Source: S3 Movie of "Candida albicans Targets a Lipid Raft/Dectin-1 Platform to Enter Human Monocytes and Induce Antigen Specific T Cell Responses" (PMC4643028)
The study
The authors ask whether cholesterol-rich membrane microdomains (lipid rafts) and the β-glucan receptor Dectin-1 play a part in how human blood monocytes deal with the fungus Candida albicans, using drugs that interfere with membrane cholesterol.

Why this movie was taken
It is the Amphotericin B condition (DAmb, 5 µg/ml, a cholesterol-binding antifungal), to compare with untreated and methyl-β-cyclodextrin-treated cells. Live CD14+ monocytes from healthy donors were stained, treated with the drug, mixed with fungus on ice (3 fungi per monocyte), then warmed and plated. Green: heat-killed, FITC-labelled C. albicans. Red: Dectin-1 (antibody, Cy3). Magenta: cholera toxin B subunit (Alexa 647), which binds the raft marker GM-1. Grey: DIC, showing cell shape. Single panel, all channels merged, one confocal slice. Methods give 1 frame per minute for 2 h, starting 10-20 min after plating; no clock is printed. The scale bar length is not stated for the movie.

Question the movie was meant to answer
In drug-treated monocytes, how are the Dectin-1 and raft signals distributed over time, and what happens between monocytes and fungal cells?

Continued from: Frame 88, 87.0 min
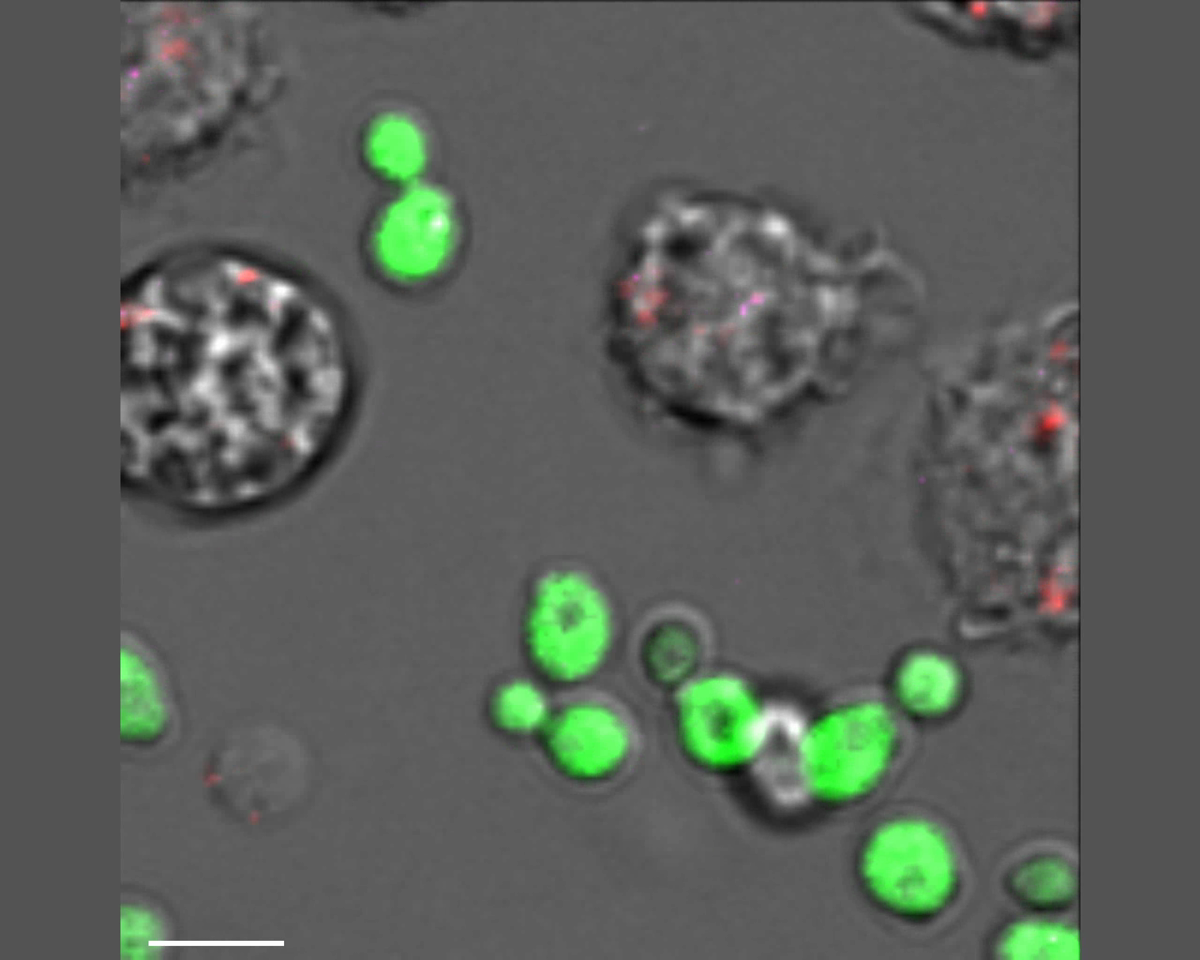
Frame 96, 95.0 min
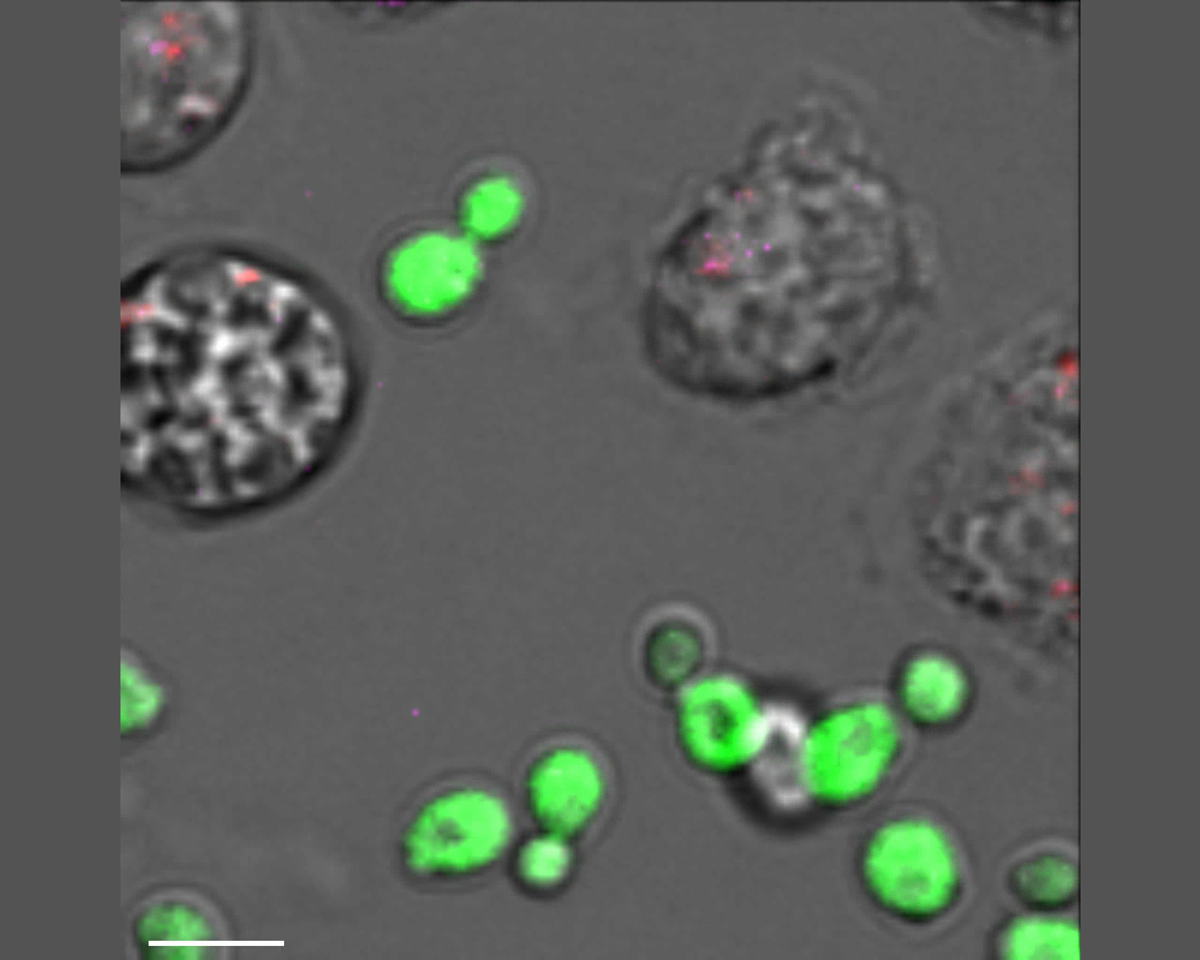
The central monocyte becomes polarised, sending membrane away from the yeasts. Loops and folds arise along its upper margin from 88 min, become a long folded process by 92 min, and give way to a ruffled sheet by 95 min. Its opposite margin smooths, and the cell body shifts toward the active side, probably through actin-driven protrusion with contraction at the rear. This looks like exploratory movement without capture.

Dectin-1 and GM-1 come together again, so their separation at 87 min was temporary. Dectin-1 brightens on the upper flank at 88 min, with cholera toxin deeper in; both scatter by 91 min, share a compact spot at 94 min, and loosen by 95 min. Since they lie beside rather than at the leading folds, shared trafficking or clustering by the probes is possible.

The ruffled monocyte above the round cell loses its irregular margin and rounds up, possibly through loss of attachment or drug stress. Three lower yeasts drift off untouched, and the neighbour's Dectin-1 regroups and scatters again.

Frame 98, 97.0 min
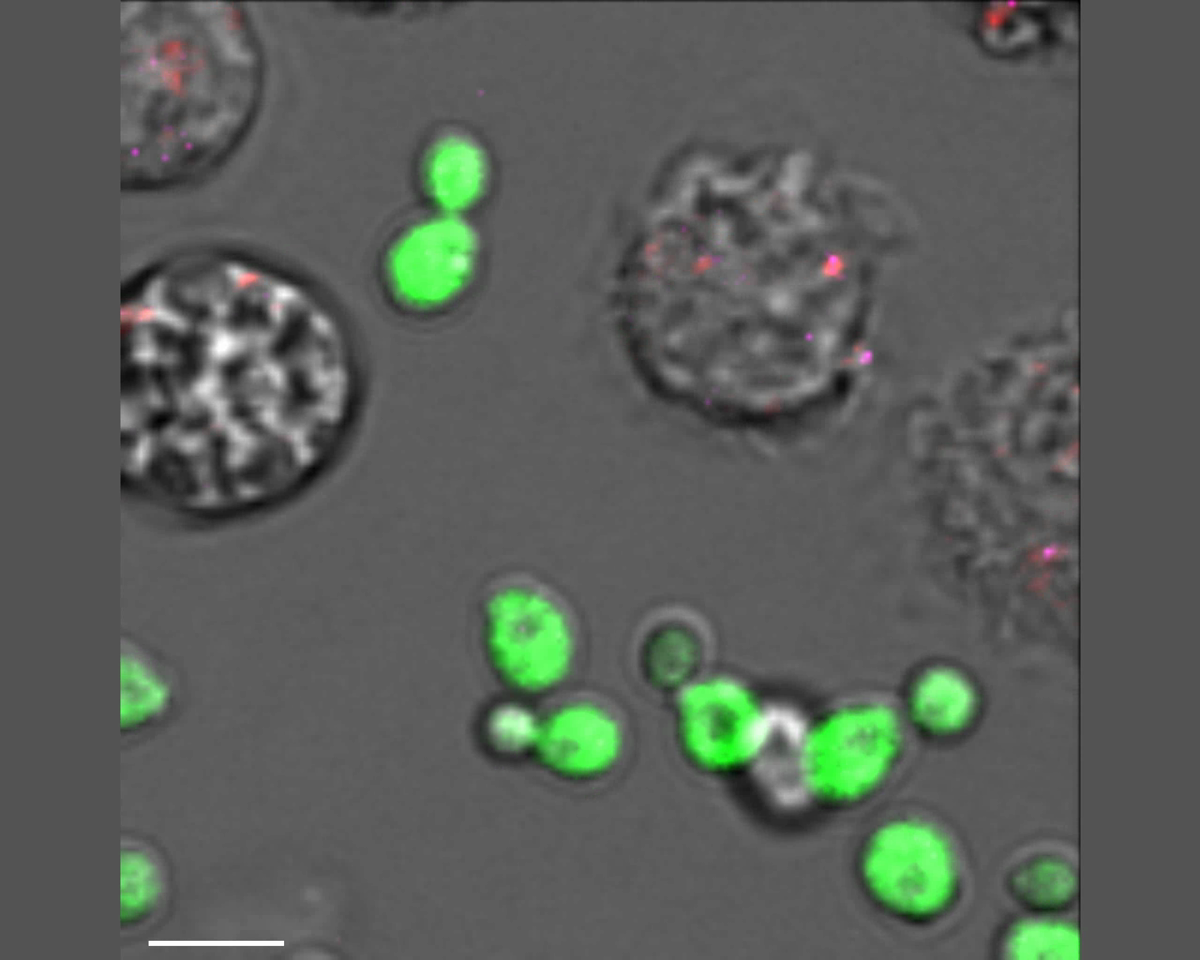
The central monocyte gives up its polarity, so the directed extension at 95 min was a short-lived excursion rather than the start of sustained migration. Its ruffled sheet withdraws by 96 min, leaving a pointed fold toward the ruffled neighbour. By 97 min the body is rounder, with folds along the upper margin and a thin looped veil beside them. Actin assembly has probably lost a single dominant front, and none of these protrusions meets a yeast.

Dectin-1 and GM-1 also change sides. At 96 min weak spots line the flank facing the round cell; by 97 min a compact mixed spot lies near the opposite flank, with cholera toxin and a little Dectin-1 at the edge below it. Transport is possible, but one minute is also enough for different clusters to enter the slice. The neighbour shows a similar pairing without yeast contact.

The rounded monocyte above the round cell stays smooth. Three nearby yeasts tumble and drift as a loose group, untouched by any monocyte.

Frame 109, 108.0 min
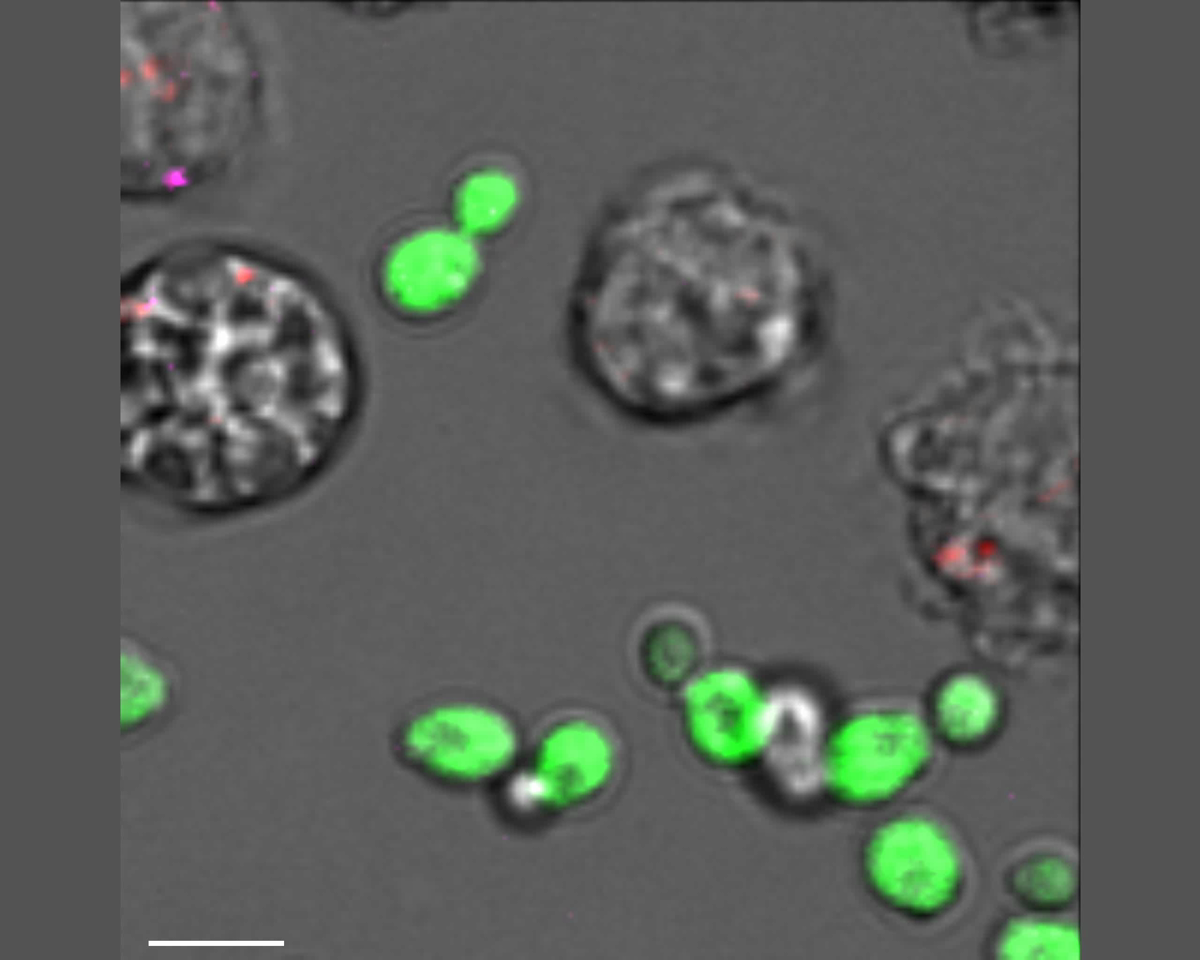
The central monocyte keeps its protrusive machinery running but ends the interval quieter. Veils surround much of it at 99 min, folds reach toward the ruffled neighbour at 102 min, and after a compact phase at 104 min it sends out broad veils and pointed processes at 106 min. By 108 min it has rounded up, with only low folds and no yeast contact. Its Dectin-1 spreads into several separate spots at 101 min, then weakens; a small cholera toxin spot at the lower edge is gone by 108 min. Dispersal, internalisation or movement out of the slice could explain this.

The smooth monocyte above the round cell shuts down. After losing its ruffles it also loses internal motion: its churning contents become almost fixed from minute to minute by about 102 min, as in the round cell, which suggests death or arrest rather than simple detachment. At 99 min one bright cholera toxin patch appears at its edge and persists while Dectin-1 lies deeper. GM-1 can therefore cluster without Dectin-1, perhaps through toxin cross-linking, but in this cell the lasting patch may only reflect a membrane that no longer moves.

The neighbour concentrates Dectin-1 along its yeast-facing margin at 99-104 min, then on its flank, where a rounded lobe bulges nearby at 108 min. It captures nothing, and the loose yeasts simply tumble apart.

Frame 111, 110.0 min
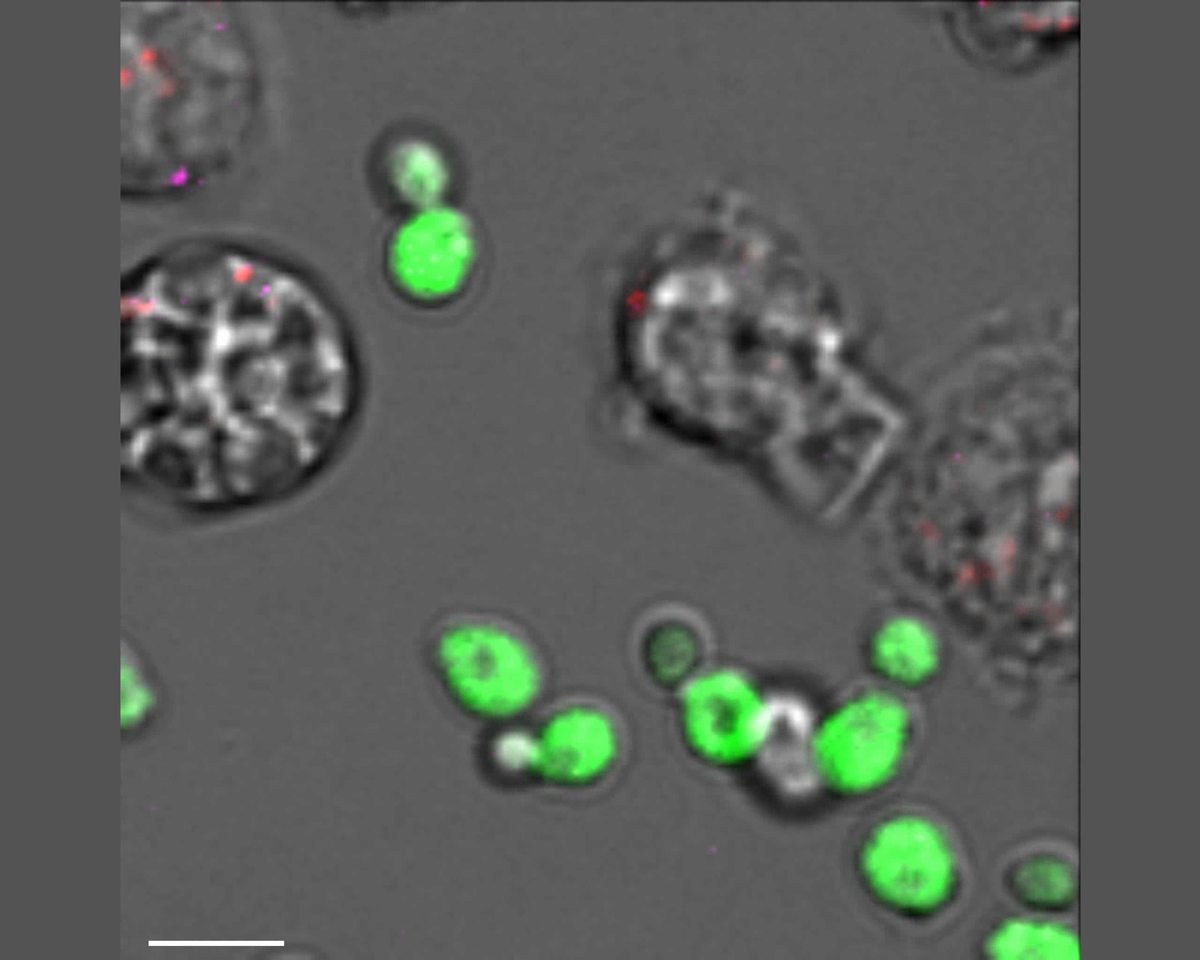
The central monocyte leaves its quiet phase and polarises again, this time toward the ruffled neighbour rather than the yeasts. Folds rise on both sides at 109 min. By 110 min the body has lengthened and moved that way behind a broad, square-ended process with straight edges, probably a folded membrane sheet stiffened by bundled actin. It stops at or just short of the neighbour, and contact between the monocytes is not clear. The neighbour's rounded lobe is replaced by a pointed fold toward the central cell at 109 min and is gone by 110 min, so both cells are protruding into the space between them, perhaps by chance.

The central monocyte's brightest Dectin-1 spot appears at the edge opposite the new process, without obvious cholera toxin, so the receptor again does not mark the protruding front. The neighbour's large Dectin-1 patch scatters, while the smooth monocyte keeps its GM-1 cluster. Yeasts only tumble and drift, including the budding pair; none is captured.

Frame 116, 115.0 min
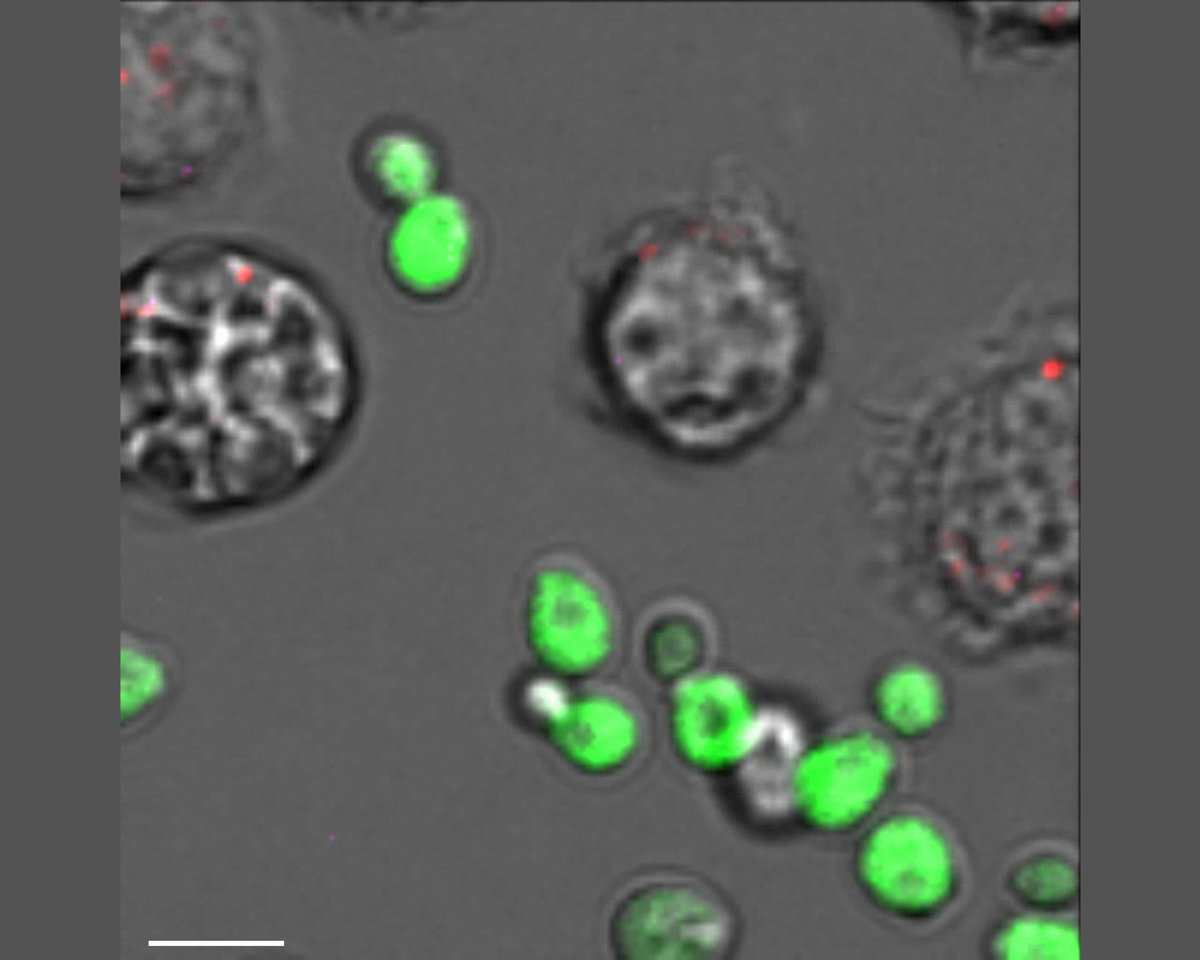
The central monocyte abandons its extension toward the ruffled neighbour within a minute, so this was another brief excursion and not a stable front or a lasting cell-cell attachment. It rounds up by 111 min, lengthens with a pointed process on the far side at 112 min, throws a looped veil back toward the neighbour at 113 min, and has a thin spike toward the yeasts at 114 min. By 115 min only low folds remain. Near the end of recording under amphotericin B, its actin-driven protrusion still works but captures nothing.

Its Dectin-1 lies with a little cholera toxin on the neighbour-facing flank at 111 min, then reappears as weak spots along the upper margin by 114-115 min, largely without it. The neighbour withdraws its margin, and a bright Dectin-1 spot appears on its upper edge at 115 min, away from yeast.

The smooth monocyte's GM-1 cluster fades from 112 min and is almost gone by 115 min, while its Dectin-1 remains. Its interior is still nearly motionless, so active removal is less likely than the cluster leaving the slice. The GM-1 clustering was in any case long-lived rather than stable.

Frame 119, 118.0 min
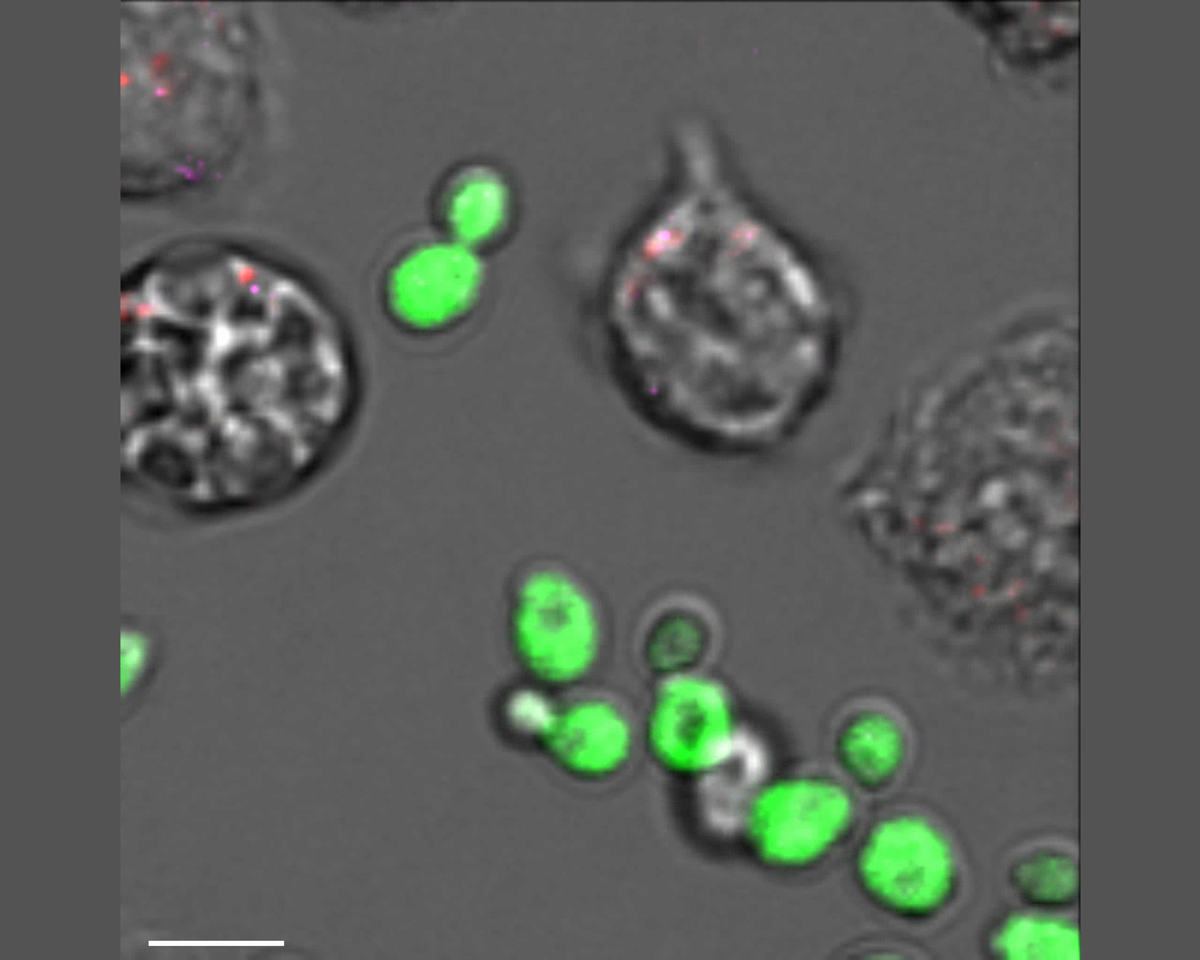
The central monocyte bursts into protrusion once more, then narrows its effort into a single process pointing away from the lower yeasts. Folds and veils rise on several sides at 116 min, collapse into a rounder body with a blunt lobe at 117 min, and give way by 118 min to a teardrop shape with a slender stalk. It could be an actin-rich protrusion or a uropod-like tail; without sustained migration, the movie cannot separate them.

Dectin-1 and GM-1 pair again, along the upper margin at 117 min and on both shoulders of the stalk at 118 min, the brighter patch facing the budding pair. That pair has drifted nearer but a gap remains, so contact did not cause the clustering.

Cholera toxin spots also appear in the round and smooth monocytes at 118 min. A slight focus change could explain this, making the smooth cell's earlier GM-1 fading less likely to be true loss. The neighbour's Dectin-1 brightens at its yeast-facing side at 116 min, then scatters as a pointed margin extends, still without capture.

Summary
Monocytes normally capture yeast when Dectin-1 binds wall β-glucan, clusters and signals, and actin raises a phagocytic cup; in macrophages Dectin-1 is already at cups 2 min after uptake starts [PMC2583056]. Cholesterol-rich domains may help gather it. Here, under amphotericin B, the central monocyte kept extending and withdrawing veils and processes within a minute or so, but no cup or captured yeast appeared. Its closest encounter was with the lower yeast, which it approached or touched at about 20, 24-33 and 48 min, perhaps pulling it at 29 min. The yeast left by 58 min, so any adhesion was weak. Dectin-1 meanwhile gathered and scattered in patches away from these contacts, sometimes with cholera toxin-labelled GM-1 (78-85, 94 and 118 min). The cell polarised briefly at 95 and 110 min and was teardrop-shaped at 118 min. The ruffled neighbour behaved similarly and met a small yeast at 36, 57 and 63 min without taking it up. The round cell's interior was almost motionless throughout, and the monocyte above it smoothed by about 93 min and went still by about 102 min; both may be dead or dying. In the active cells membrane motility persisted; firm adhesion or receptor engagement probably failed.

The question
The movie answers partly. Dectin-1 formed small, changing patches, at the margin and apparently inside cells, and did not line any yeast surface (0, 16-17, 48 min). The nearest to recruitment was in the neighbour, where it banded along the yeast-facing margin at 54 min and lay just behind a near-contact at 57 min. GM-1 appeared as sparse spots. In the central cell about 64% of cholera toxin signal lay close to Dectin-1, against about 13% expected by chance, so the pairing is real, though intermittent and weak in amount. Contacts were brief, and no uptake was seen through 118 min. In the study's untreated movie one of two main monocytes engulfs a budding yeast by 8 min, and Dectin-1 and GM-1 coat it within minutes and stay concentrated there for over an hour; in the methyl-β-cyclodextrin movie Dectin-1 is scarcer and cholera toxin mostly lies apart from it. Amphotericin B therefore looks intermediate in marker pairing. In model membranes it inserts into cholesterol-containing bilayers without extracting the cholesterol [PMC7762259], which could explain that. One movie per condition cannot prove the drug's effect: this is one slice with one monocyte entirely in view, surface and internal label cannot be told apart, antibody and toxin may cluster their targets, and bound antibody might block β-glucan binding.

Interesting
1. Dectin-1 patches repeatedly formed and broke up without yeast (central cell 74-85 min; often in the neighbour, though at 54-57 min its patches faced a yeast). This could be membrane flow, recycling or antibody-driven clustering. The repetition is fairly certain; the mechanism is not. Monovalent Fab labelling, fast z-stacks and a surface-quenching step would test it.

2. FITC-negative spheres carried Dectin-1 and, at 85 min, a cholera toxin spot. They may be blebs shed from monocytes, perhaps through sterol disturbance, removing receptor from the surface. I am moderately sure they are monocyte membrane, but no shedding was seen. Count them with and without drug, with membrane dye and annexin V.

3. One monocyte was still from the start and another stopped during recording: it lost its ruffles by about 93 min, then its internal motion by about 102 min. Drug damage is tempting, but in the untreated movie a monocyte also rounds up and goes still from about 60 min, so imaging or handling stress is as likely. The loss of motion is clear; death is a guess. Viability dye, calcium imaging and unilluminated fields, with and without drug, would separate these.

